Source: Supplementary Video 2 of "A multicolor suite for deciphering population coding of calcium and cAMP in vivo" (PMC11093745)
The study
The authors engineered a green fluorescent cAMP indicator (cAMPinG1) and a red calcium indicator (RCaMP3), and use them together to image both signals in cultured cells and in the mouse brain.

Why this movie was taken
It is a dual-color two-photon recording in the primary visual cortex (layer 2/3) of an awake, head-fixed mouse shown moving gratings in eight directions to the contralateral eye. Viruses carrying both sensors were injected into the cortex. Top row, magenta: RCaMP3 (brighter when calcium rises), excited at 1,040 nm. Bottom row, green: cAMPinG1-ST (brighter when cAMP rises), targeted to neuronal cell bodies by a ribosomal protein tag, excited at 940 nm. The three columns are z-planes #1 to #3, 30 µm apart, each imaged at 3.4 Hz. Each panel is 339 × 339 µm; there is no scale bar. The printed clock runs from 00:00 to 08:51 (apparently min:s). No stimulus marker is visible in the first and last frames.

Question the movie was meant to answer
Can calcium and cAMP be followed together in many single neurons during visual stimulation, and how does each signal behave across cells and over time?

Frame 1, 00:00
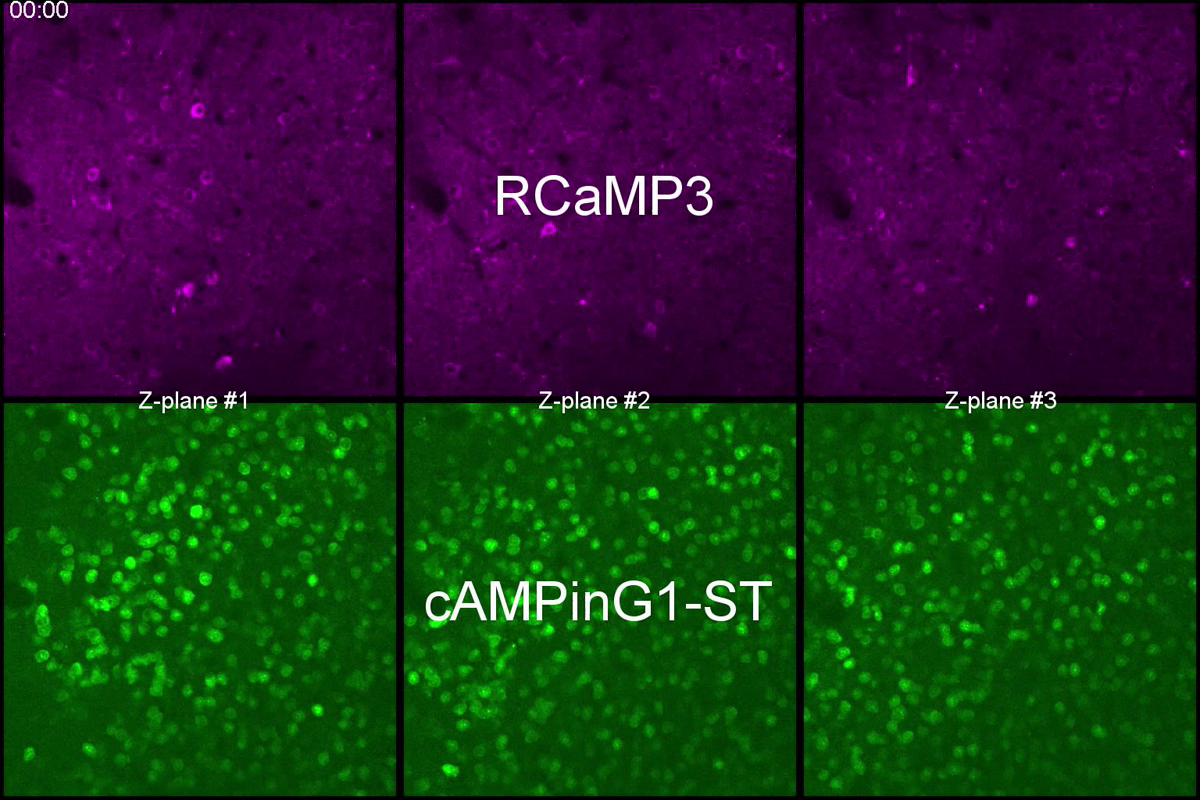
Layer 2/3 of mouse visual cortex is packed with excitatory neurons and scattered inhibitory cells, and many of its neurons respond best to particular edge orientations or motion directions. When such a cell fires, voltage-gated channels admit calcium within milliseconds. cAMP is slower: adenylyl cyclases make it, driven by Gs-coupled neuromodulator receptors (for noradrenaline, for example) and, for some isoforms, by calcium-calmodulin, and phosphodiesterases remove it. PKA, one of its targets, tunes excitability and plasticity. The gratings therefore test whether cAMP follows each neuron's own firing, a brain-wide signal such as arousal, or both.

At this moment only a handful of somata per plane stand out in RCaMP3, several as rings around an unlabelled nucleus, over a faint neuropil of dendrites and axons. This fits the sparse firing known for this layer, although strong expression could also make a cell bright. The soma-targeted cAMPinG1-ST instead shows hundreds of cell bodies in all three planes, so resting fluorescence makes most of them traceable. Their uneven brightness mixes sensor amount with cAMP level, so one frame cannot rank them. One soma in the shallow-numbered plane #1 is bright with both sensors, showing co-expression but not yet coupled signalling. Only changes within each cell will reveal that.

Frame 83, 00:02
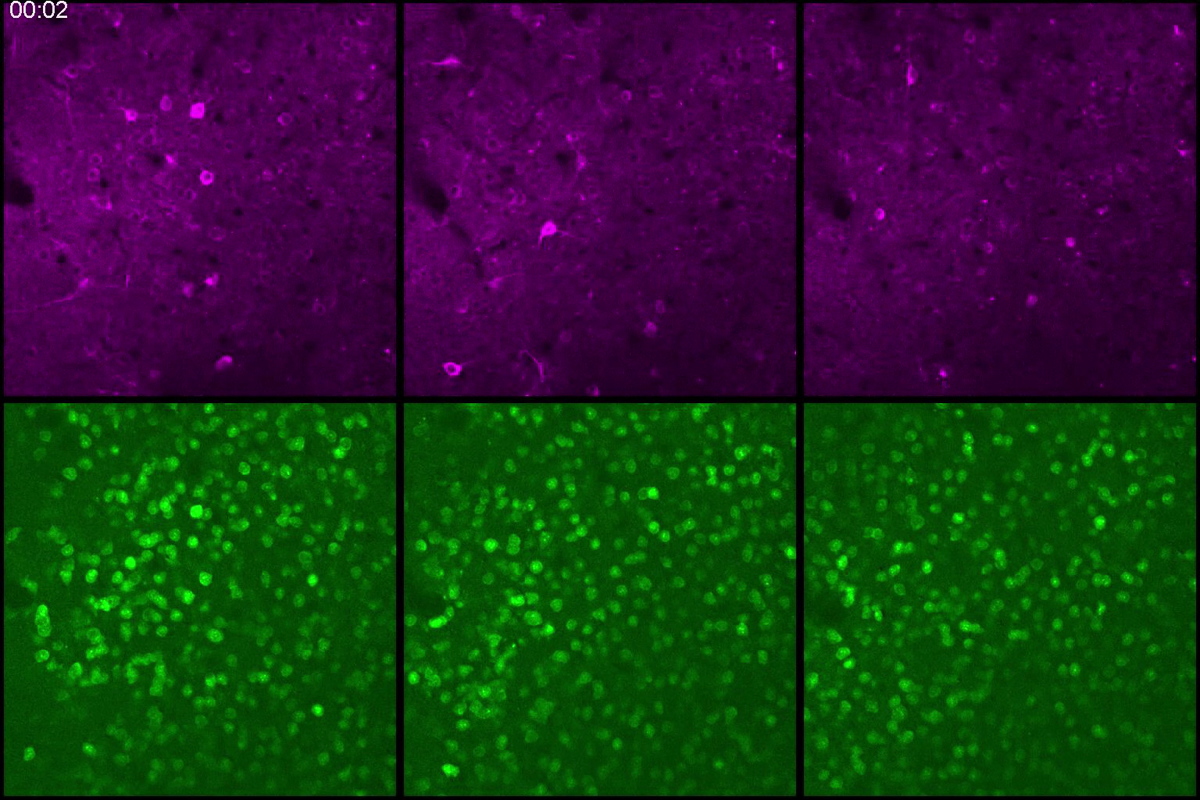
A scattered subset of neurons has fired within about two seconds, while cAMP has not visibly followed. In plane #2, RCaMP3 brightens a soma and the process leaving it, and a faint ring-shaped cell near the edge becomes bright. Other somata brighten in planes #1 and #3, and thin dendrite-like processes appear. Probably action potentials opened voltage-gated calcium channels in soma and dendrites. Meanwhile one bright plane #1 soma dims, as expected when pumps and exchangers clear calcium after firing, while its close neighbour brightens. The cAMPinG1-ST somata stay in place, so tissue movement is an unlikely explanation.

Active cells lie among quiet ones, a pattern consistent with mouse visual cortex, where differently tuned neurons intermingle; without a stimulus marker, spontaneous firing is equally possible. The soma bright with both sensors gains calcium, but its cAMPinG1-ST signal is already at the display ceiling, so a cAMP rise there could not show. Elsewhere no soma has clearly gained cAMP. Cyclases may need more time or more calcium entry.

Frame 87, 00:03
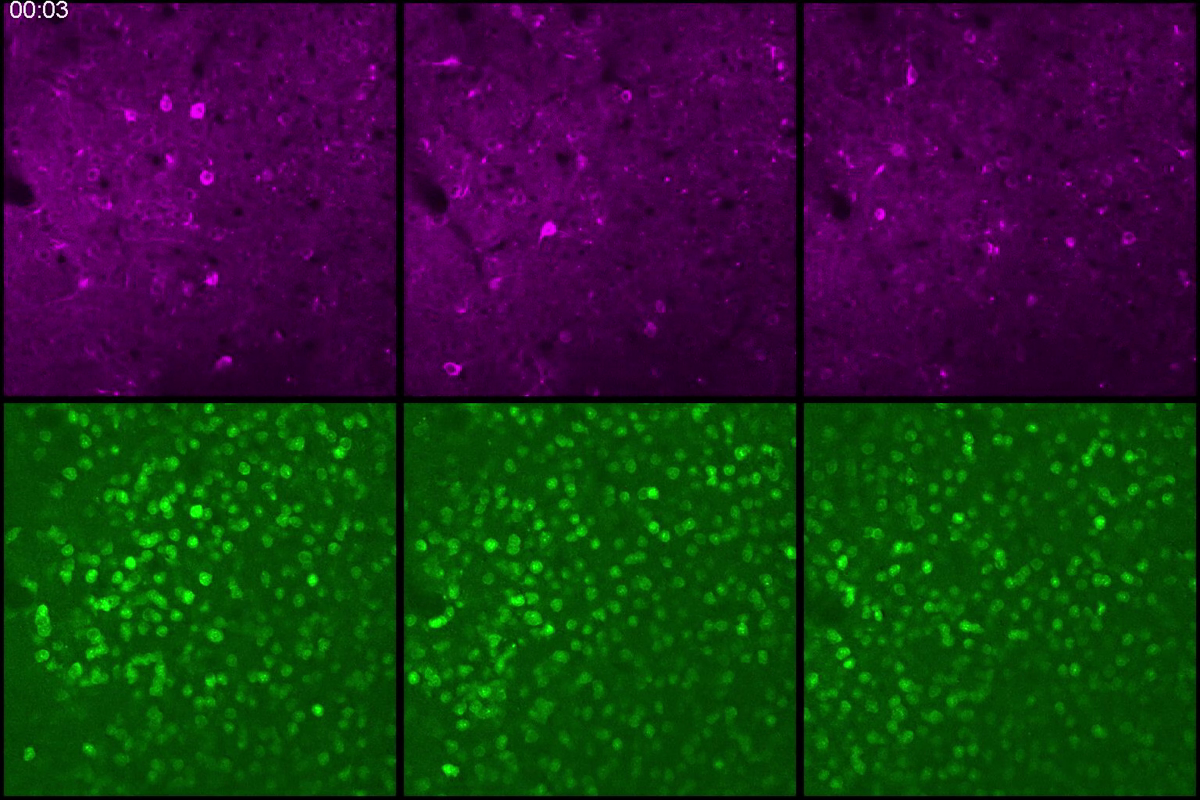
Activity is passing from one small set of neurons to another within about a second, while cAMP holds steady. In plane #3, RCaMP3 brightens a closely spaced pair of small profiles, a broad, diffuse soma and a short process near the vessel, then a separate ring-shaped soma. In plane #2, a ring-shaped cell and fine processes beside the vessel also gain signal. These cells have probably just fired, and a change in grating or spontaneous activity could explain the turnover.

Other cells are recovering. The long thin processes in plane #1 and a branched one in plane #2 fade almost completely, while the large plane #2 soma stays bright as its process dims. Thin dendrites have more membrane per volume, so pumps and exchangers can clear their calcium faster than the soma's.

No cAMPinG1-ST soma changes clearly, even where calcium stays high. One second is probably too short for visible cAMP build-up, so coupling remains untested.

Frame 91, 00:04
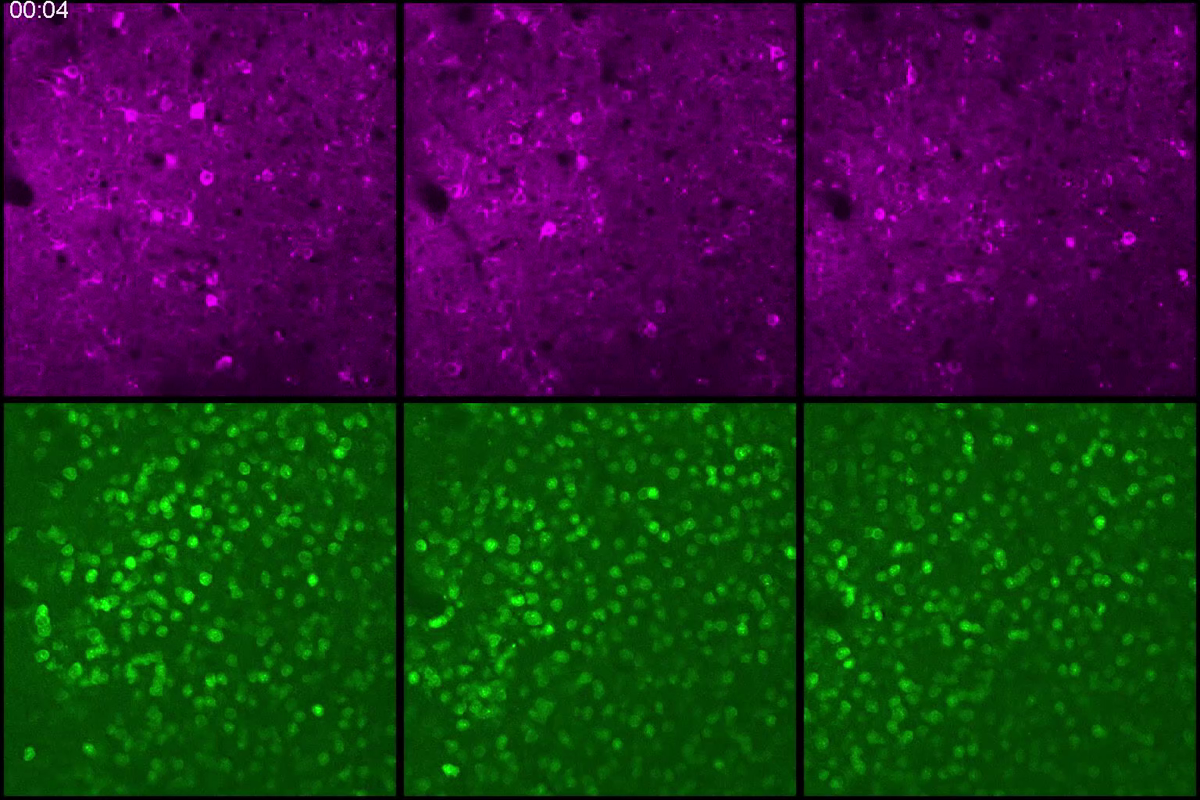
Activity has broadened from scattered cells to a wider part of the network. RCaMP3 brightens the neuropil in all three planes, most clearly on the vessel side, so many fine dendrites and axons are probably gaining calcium together. Vessels and the dark spaces between cells stay dark, which argues against a simple rise in background light. Shared visual drive, as at a grating onset, would do this, but so would a burst of arousal or movement.

More somata join in. In plane #1 a cell brightens and stays bright directly beneath an already active one, whose own signal falls. Others light up in plane #2, and a ring-shaped cell strengthens in plane #3. The bright ring-shaped cell near the edge of plane #2 fades, so its calcium transient lasted only a second or two. Common input thus recruits only some cells, probably through differences in tuning and inhibition.

cAMPinG1-ST shows no matching rise, so even this broader activity has not visibly raised somatic cAMP yet.

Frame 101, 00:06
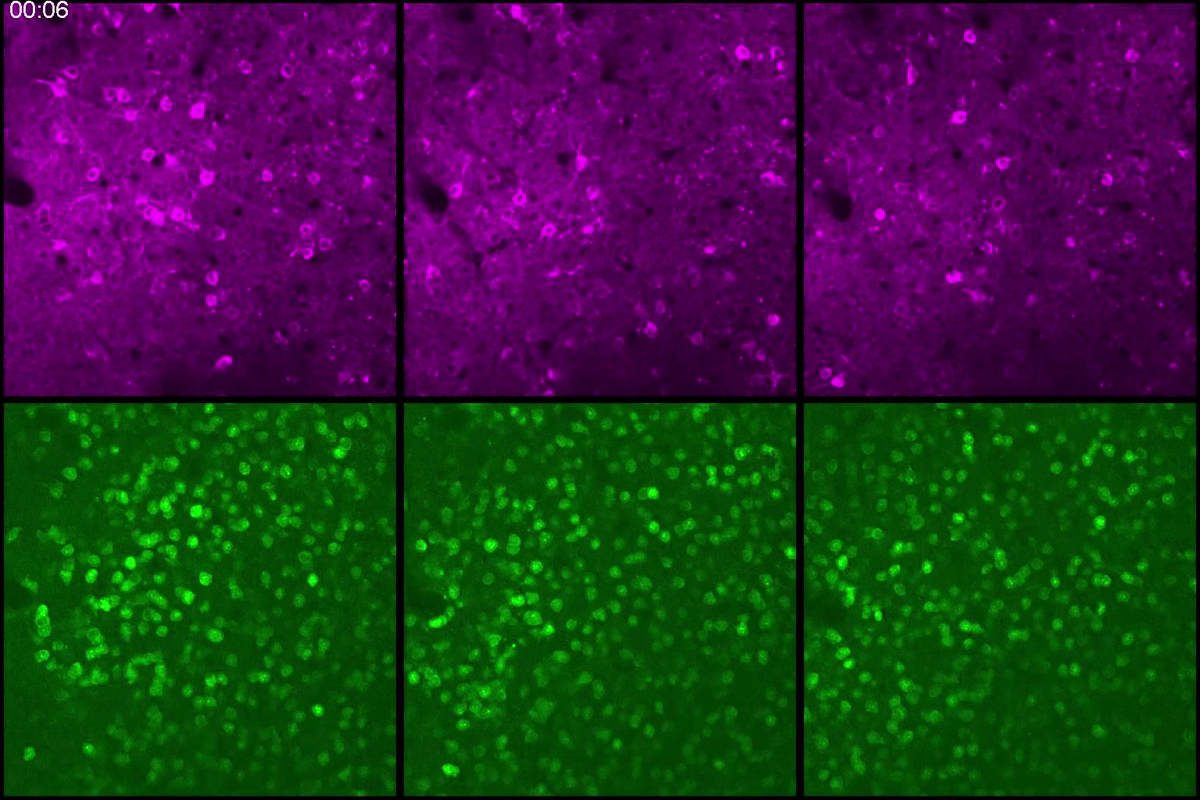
The active ensemble is turning over again while shared drive seems to build, and the first cAMP responses are beginning. RCaMP3 rises further in the vessel-side neuropil, and new ring-shaped somata light up in all three planes. Many appear almost together, such as the cell near the vessel in plane #1. Others join later, including one beside a dark gap and, last, one in a small cluster away from the vessel. A new or drifting grating could recruit cells in this staggered way as it matches their tuning and receptive-field position, though arousal or spontaneous firing remains possible.

Earlier responders recover: the large plane #2 soma and two bright plane #3 cells dim. One plane #1 ring cell fades and then brightens again, probably a second burst of spikes, so its calcium seems to follow firing within about a second.

Most cAMPinG1-ST somata hold steady, but two that have just fired begin to brighten: a soma just below the vessel in plane #1 and the plane #3 ring-shaped soma that lit up at 00:03. Their cAMP climbs by roughly a fifth, two to three seconds behind calcium, as expected if calcium-sensitive cyclases are engaged.

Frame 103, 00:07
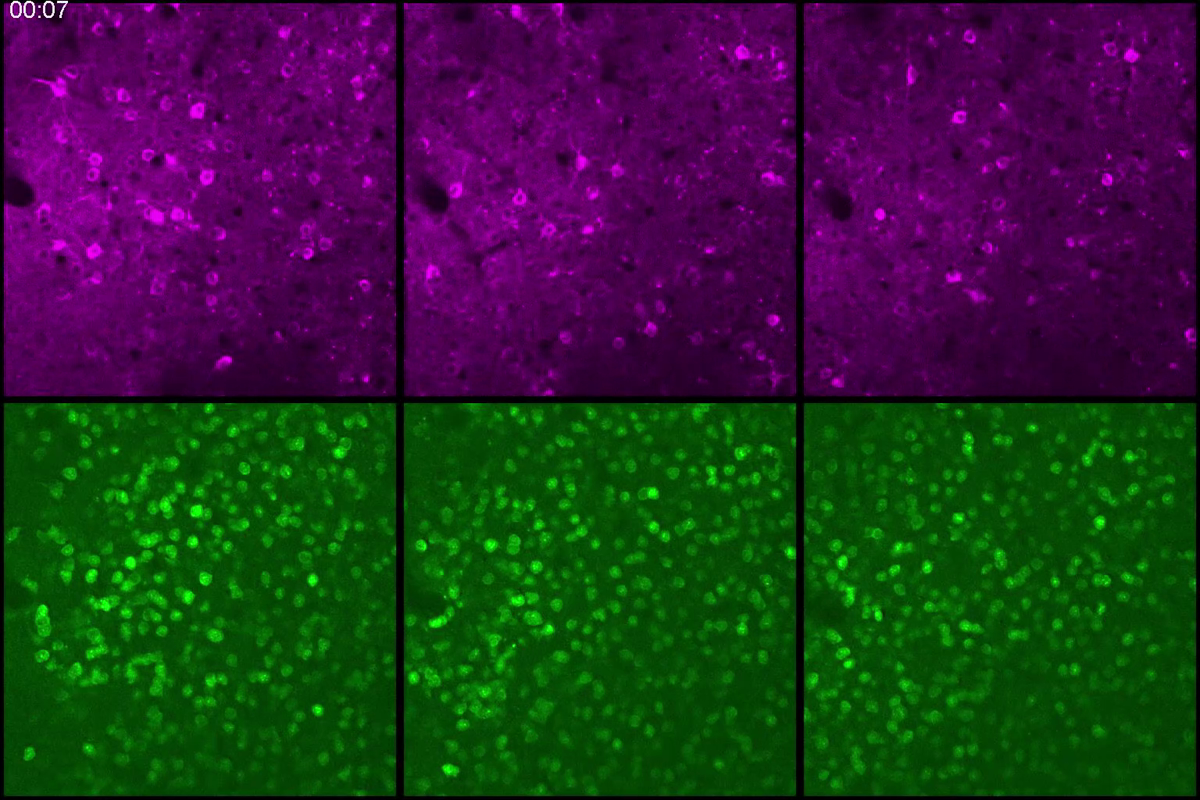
The shared drive is ebbing, while a few neurons start or strengthen their own responses. RCaMP3 falls across the neuropil in all three planes, so the broad calcium rise in fine dendrites and axons was a transient of a few seconds. That fits a passing grating response or a brief arousal burst. Many recruited somata recover with it, including a stacked pair of ring-shaped cells in plane #1 and two bright cells in plane #3, probably as firing slows and calcium is extruded.

Against this decline, a soma below the vessel in plane #1 brightens strongly, as do a neighbouring pair in plane #3, and new ring-shaped cells appear in plane #2. Their opposite course argues against a uniform loss of signal and suggests cell-specific input, perhaps different tuning. Several somata stay bright throughout, through repeated firing or high sensor expression.

In cAMPinG1-ST, the two somata that had begun to rise keep climbing, including the plane #3 one whose calcium is already falling. cAMP is thus outlasting calcium there. Only a handful of cells show this, and most somata are still unchanged.

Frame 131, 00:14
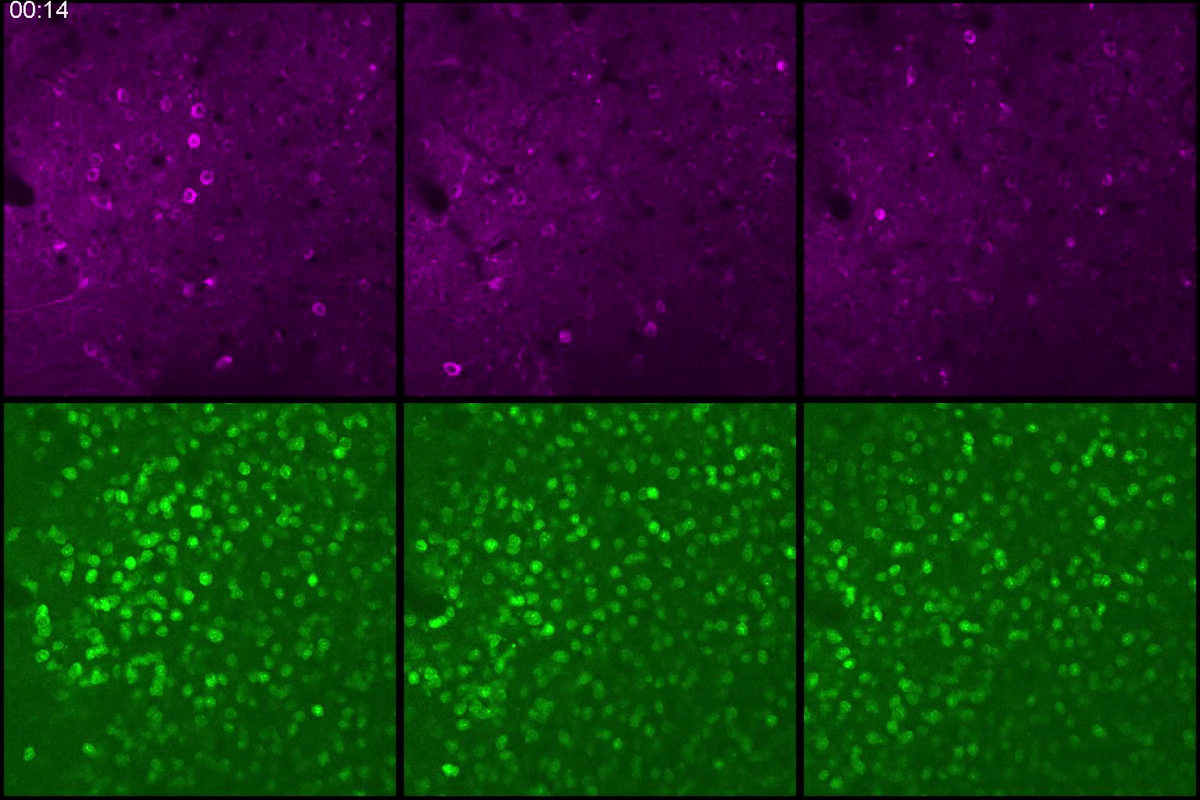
Calcium settles while cAMP climbs: the shared wave has left a delayed, cell-specific cAMP response. RCaMP3 falls in the neuropil and most somata of all three planes over about seven seconds, but roughly one cAMPinG1-ST soma in fifteen, in all three planes, is now at least 15% brighter than at the start. A plane #1 soma in the central group, calcium-bright since 00:04, gains about 60%; one just below the vessel in plane #2 gains about 40%. Their rises begin seconds after calcium and continue as the neuropil ebbs. Calcium-stimulated cyclases, which are known to link calcium entry to cAMP in neurons (PMC1395303), would explain this, though neuromodulators may help.

Single plane #1 cells still fire in sequence. A soma far below the vessel brightens at about 00:10 and fades; another, away from the vessel, peaks near 00:12; two near the previously active group brighten at about 00:13, and a long thin process appears.

Coupling is not universal. One ring-shaped cell at the far edge of plane #2 lights up by 00:09 and stays calcium-bright for about five seconds, yet its cAMP does not change.

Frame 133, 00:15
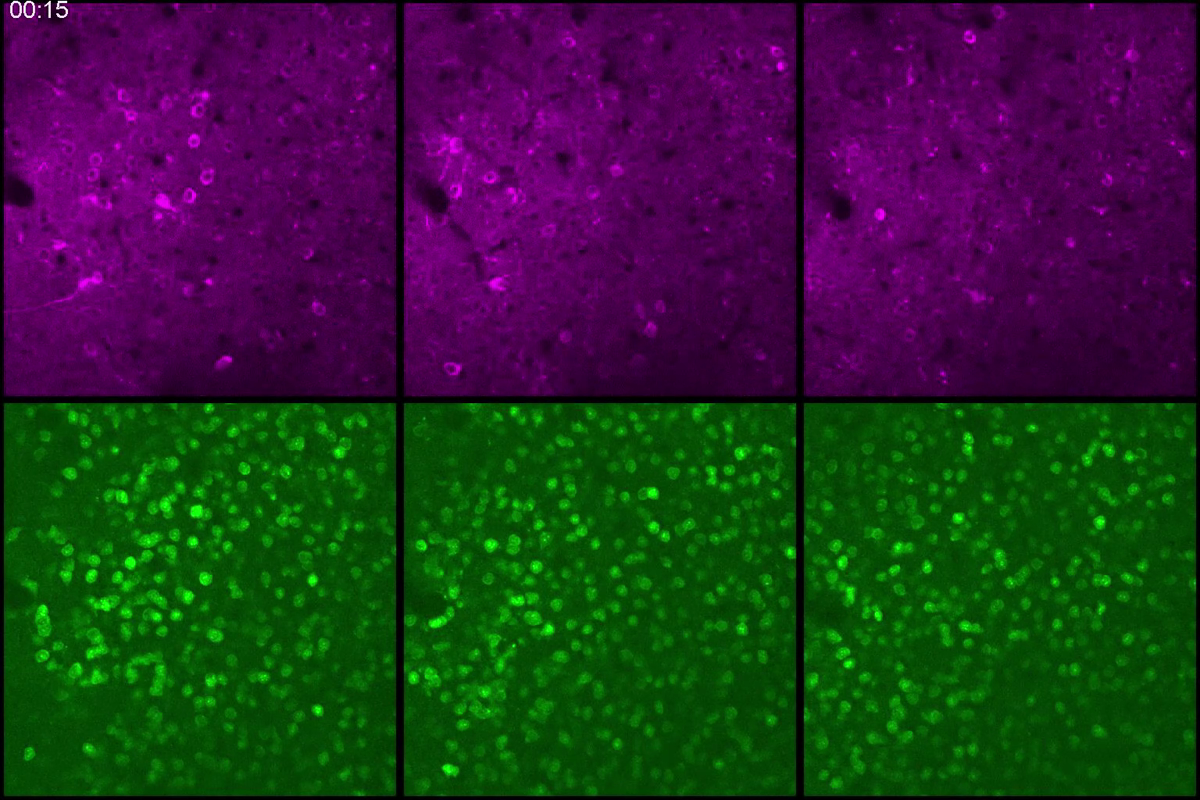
A second wave of shared activity is sweeping the network, about eleven seconds after the first. RCaMP3 rises within about a second in the neuropil of all three planes, again most strongly on the vessel side, while the vessels stay dark. The recurrence fits a new grating onset, though two waves do not establish a rhythm and a burst of arousal remains possible.

Some neurons join strongly. In plane #2, a soma above the vessel lights up along with its radiating processes, as do several nearby ring-shaped cells. In plane #1, a soma with a short process brightens, and the long thin process now clearly meets a bright soma, so calcium is probably rising in both the dendrite and cell body of one spiking neuron.

Meanwhile the sustained ring-shaped cell at the far edge of plane #2 and its neighbour fade. The new input therefore does not re-excite every recently active cell, perhaps because their tuning differs.

cAMPinG1-ST does not follow this sharp onset. The somata that gained cAMP after the first wave simply stay high, so cAMP bridges the gap between two calcium waves in those cells.

